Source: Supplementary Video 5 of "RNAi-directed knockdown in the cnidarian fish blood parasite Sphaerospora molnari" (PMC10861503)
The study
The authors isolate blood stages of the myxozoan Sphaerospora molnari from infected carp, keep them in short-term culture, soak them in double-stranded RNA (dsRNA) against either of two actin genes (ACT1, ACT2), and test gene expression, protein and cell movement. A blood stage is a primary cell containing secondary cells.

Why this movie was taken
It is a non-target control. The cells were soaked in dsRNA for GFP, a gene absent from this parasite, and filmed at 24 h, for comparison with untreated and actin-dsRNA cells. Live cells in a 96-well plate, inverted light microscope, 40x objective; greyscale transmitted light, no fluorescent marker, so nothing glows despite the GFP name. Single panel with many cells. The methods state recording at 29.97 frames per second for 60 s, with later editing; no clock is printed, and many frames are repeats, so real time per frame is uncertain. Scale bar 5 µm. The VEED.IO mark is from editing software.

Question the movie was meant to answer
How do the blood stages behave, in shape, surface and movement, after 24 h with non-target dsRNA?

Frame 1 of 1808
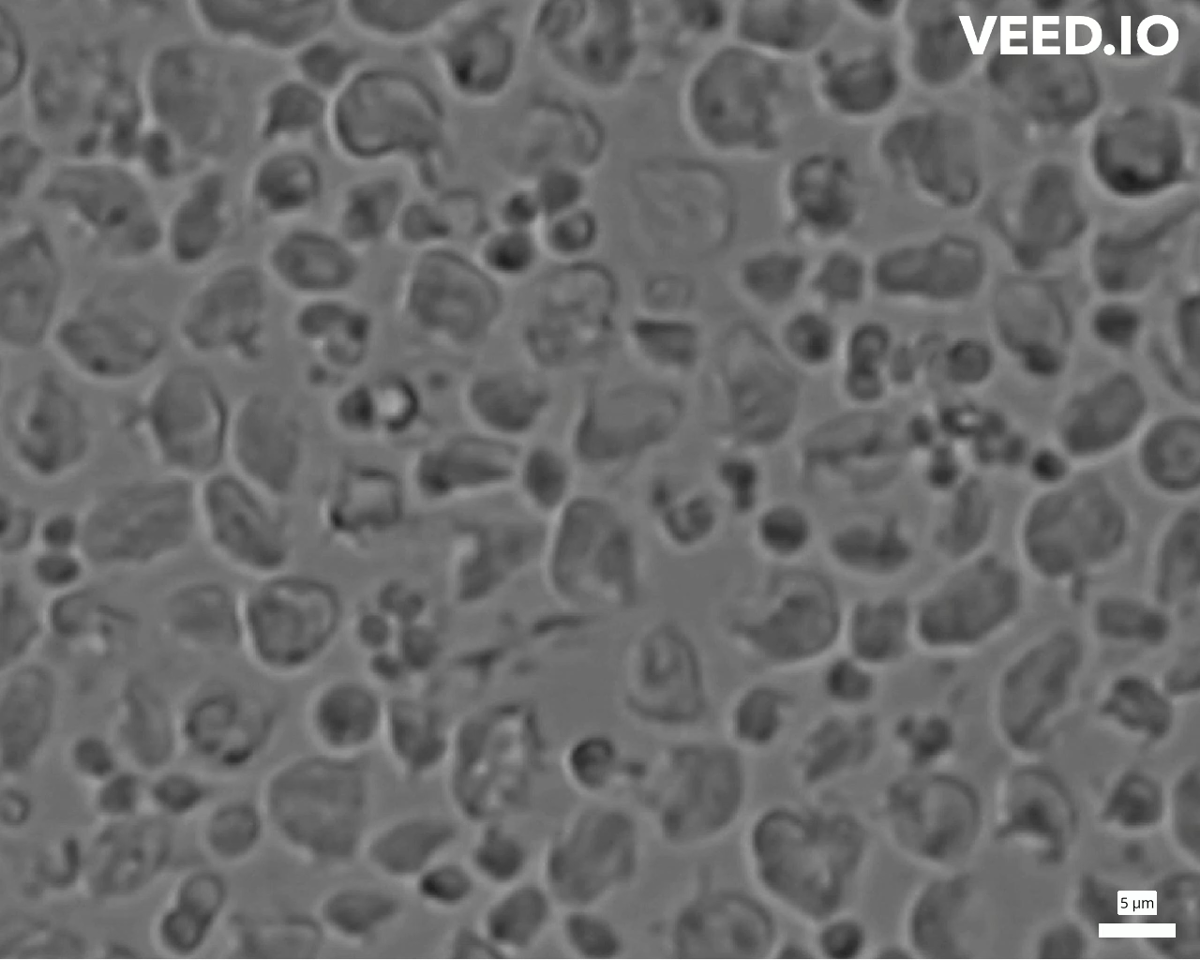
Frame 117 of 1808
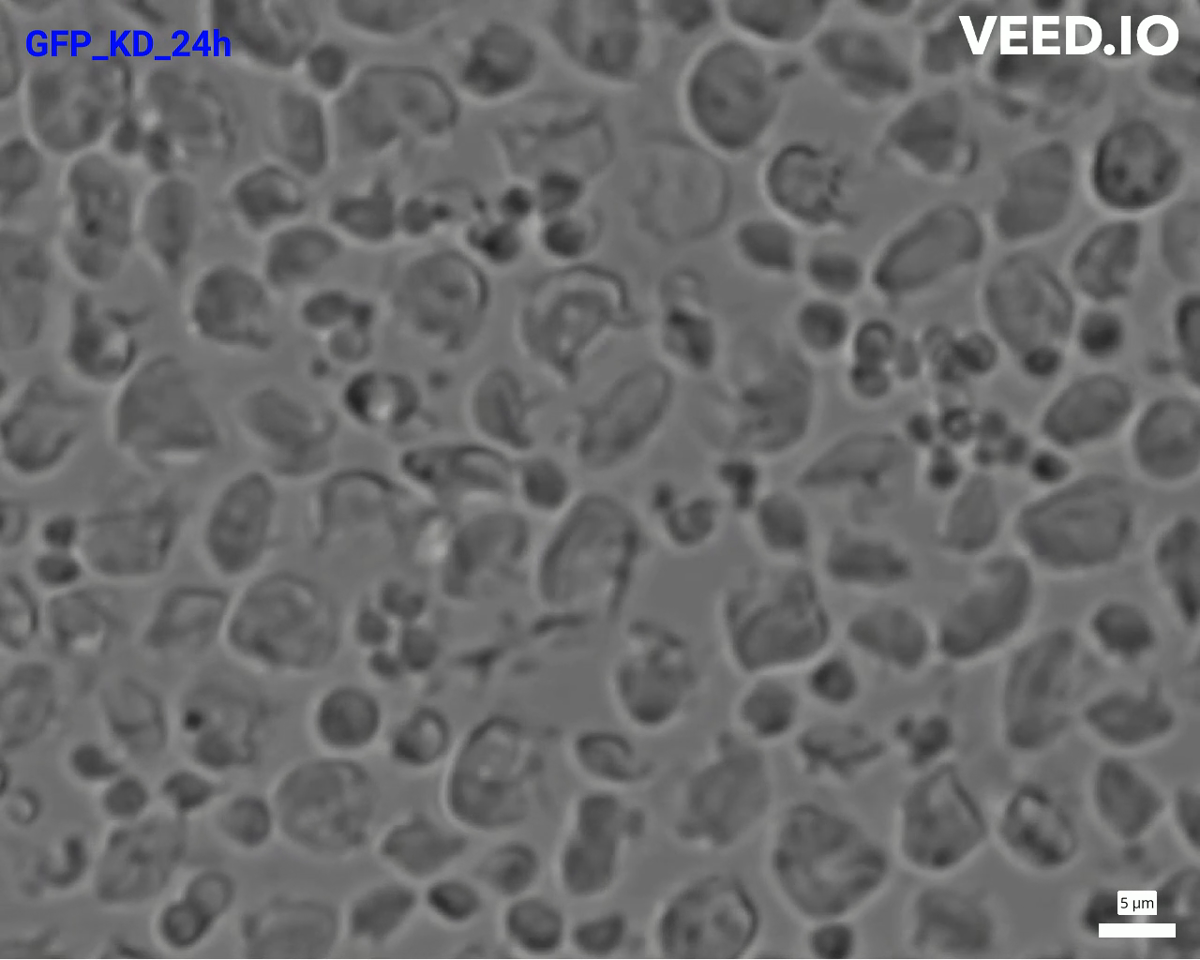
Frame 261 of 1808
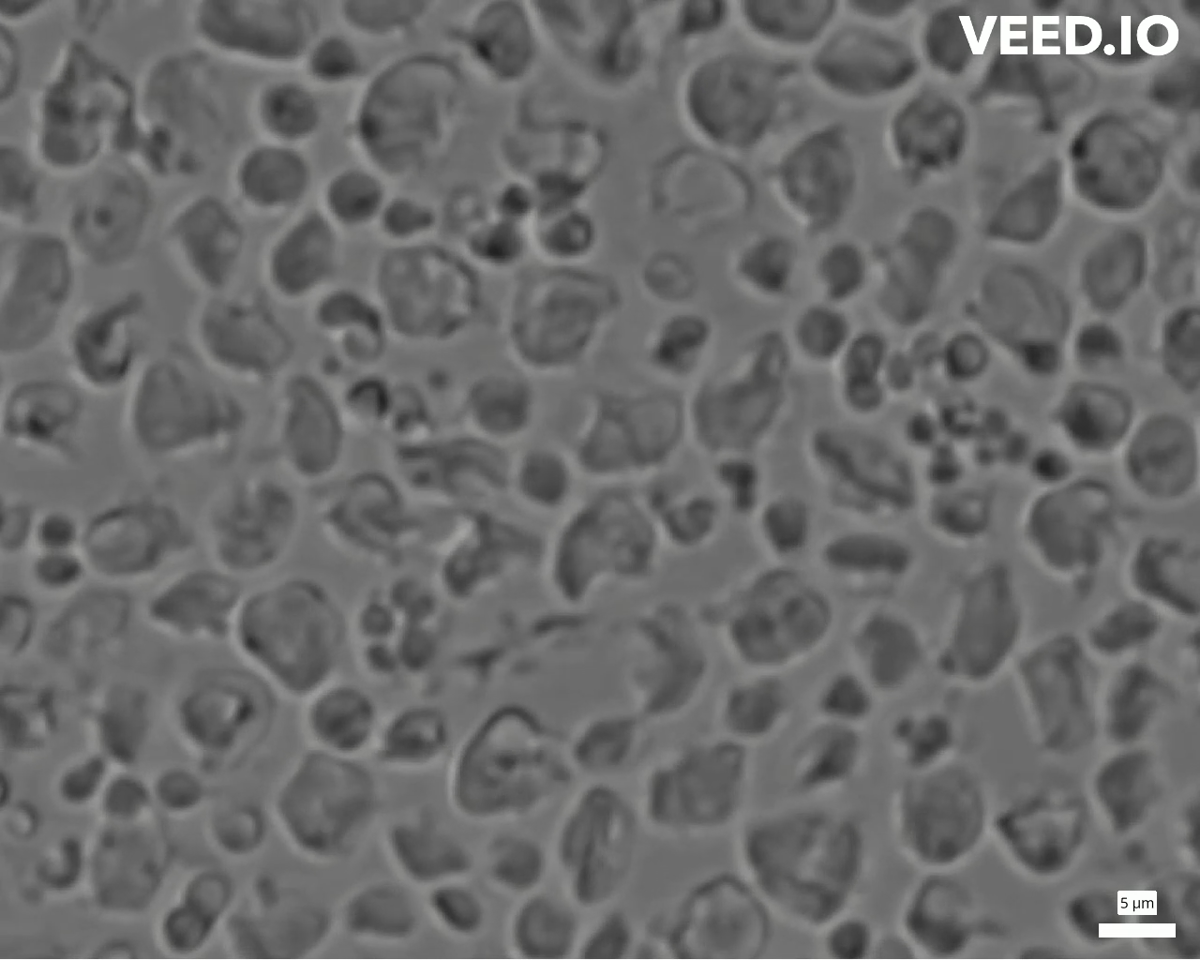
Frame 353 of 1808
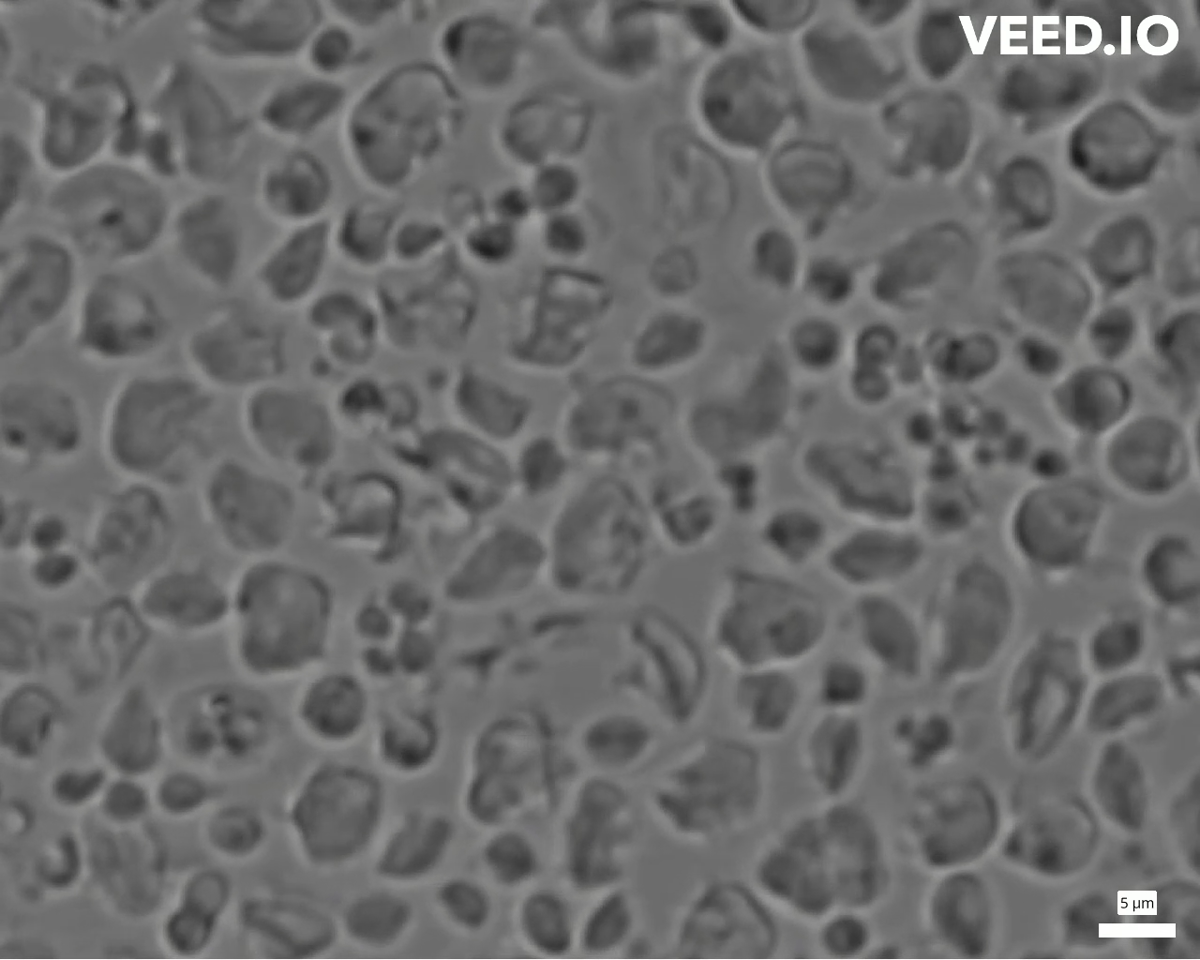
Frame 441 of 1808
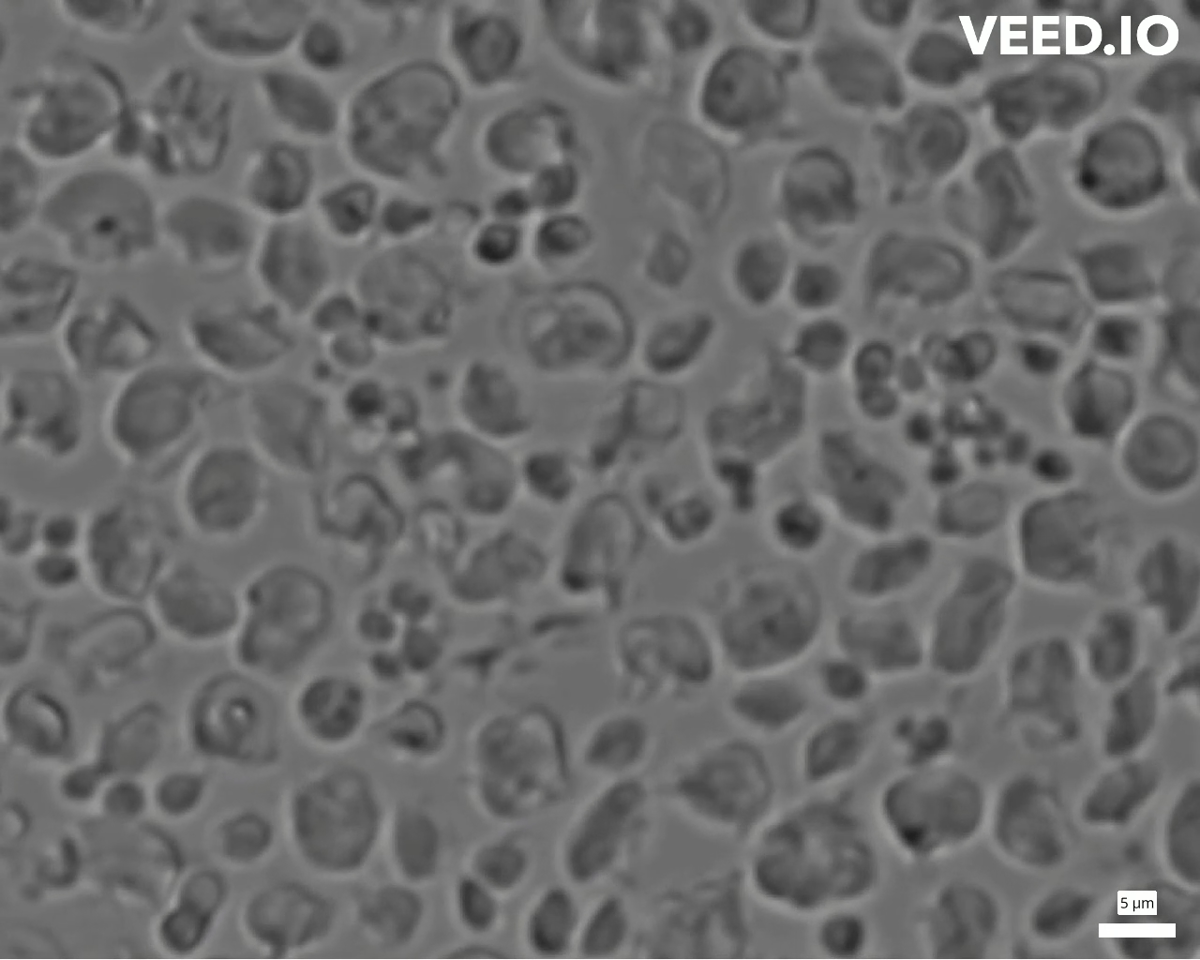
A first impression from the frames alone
One cell stays circular all movie while its internal bar changes orientation. Frames show: this cell is a near-perfect disc in essentially every sampled frame, while its neighbours fold, taper and fray. Its interior is not static: an internal bar or pair of arcs lies roughly crosswise near 258, oblique at 877-881, nearly upright at 1186, and is replaced by a ring or spot at 649 and 1444. Established knowledge: earlier work explains turning in these stages by surface folds, and a primary cell contains secondary cells. Inference: either the contents turn inside a quiet primary cell, or the whole sphere spins without visible folds, which the fold-induced model does not readily explain. It could also be a host leukocyte or an arrested stage. The notes do not follow this cell.

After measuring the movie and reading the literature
One nearly round parasite tumbles as a unit
One fish-blood parasite cell keeps a nearly circular outline while its interior, out to about four fifths of its radius, turns back and forth together; what drives the turning was not found.

The blood stages of Sphaerospora molnari turn on the spot, and the accepted account is that folds of the outer, primary cell push them around. The first reader picked one cell that stays round while its inside changes orientation, and asked whether only the contents turn or the whole sphere spins without folds. My tests do not settle what drives the turning. They concern one cell.

The observation holds. Median axis ratio is 0.89 and solidity 0.972, against 0.665 and 0.903 for other objects, of which about 2% match both. It is not a perfect disc: it is slightly teardrop-shaped around frames 289-361, and an outline could be measured in 141 of 452 kept frames. Inside, a dark bar becomes a spot and a bar again within a few kept frames, as a body tilting towards and away from the viewer would.

Contents turning inside a quiet cell is disfavoured. In 101 of 115 larger turns the outer ring went the same way as the inner disc; in 8 it went the other way and in 6 it did not move. A synthetic contents-only turn leaves the ring at zero, and shifted centres on a still frame give no such agreement. The ring does turn 18-27% less than the disc, and nothing beyond about 0.85 of the radius was measured, so some shear or a thin still envelope remains possible.

A bright speckled patch recurs just inside the rim, weakly tied in angle to the bar. I read it as a small fold; that is inference. Neither its contrast nor any outline change comes before faster turning. That counts against a visible fold causing each turn, but one focal plane cannot show folds above or below. Being pushed by neighbours is not supported: turning is unrelated to displacement.

The best reading is an ordinary living blood stage at the round, small-fold end of published tumbling. Turns go both ways about equally (92 and 90). A host cell is unlikely given the motion and the method's purity, but no stain settles it. No equally persistent disc was seen in five other movies, sampled by eye. None of the source figures opened plots motion.

Those five are really four recordings: Supplementary Video 3, labelled GFP 48 h, and Video 6, labelled untreated 24 h, match at 5 of 5 times tested. This does not touch the present cell, but it removes one control and deserves a question to the authors.

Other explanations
1. Contents turn inside a quiet primary cell. Against: ring follows the disc in 101 of 115 larger turns, and the synthetic contents-only case is told apart. For: ring lags by 18-27%; a still envelope outside 0.82-0.85 R is not excluded, and the patch lies inside the outline. About 15%.

2. The sphere turns without folds. For: no outline or patch change precedes turning. Against: a rim patch exists, and folds on the upper or lower face would be invisible in one focal plane. About 9%.

3. Host leukocyte. Against: live stages are told from host cells by motility, and the isolation method gave 99-100% purity. No stain here. About 5%.

4. Passive turning by neighbours or flow. Against: turning is unrelated to displacement (rho 0.05, p 0.44, n = 221) and is as large, median 8°, in the least-displaced third as in the most-displaced third. Contact timing was not tested. About 4%.

5. Focus change, repeats or centring error. Against: checks. About 2%.

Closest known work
PMC5159882 (opened) is nearest: folds make the cell rotate on its axis with continual changes of direction, on the spot, in stages of all sizes and secondary-cell numbers. Same: reversing 3D rotation in place. Differs: it calls the primary cell extremely plastic, with folds forming on different sides at once. What is left as new is small: one persistently near-round turning cell, and a measurement that inner and outer parts turn together.
PMC10861503 (source, opened): same motion, no such cell in the passages read.
PMC8833907 (opened): live stages recognised by motility; 99-100% pure isolates. Bears on identity only.
PMC3292617 (Ceratomyxa puntazzi motility and budding): search hit only, not opened.

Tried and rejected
Circle-fit radial spread was biased by touching neighbours; segmentation shape was used instead; a first segmentation run gave no output. Patch contrast as a trigger: no positive lead, weakly negative. Outline deviation as a trigger: none. Displacement as a sign of passive turning: none. Patch as an exact body-fixed mark: only weakly associated. A round barred cell in Supplementary Video 1 as a repeat: deforms strongly. Literature search for whole-cell rotation in suspension: nothing relevant.

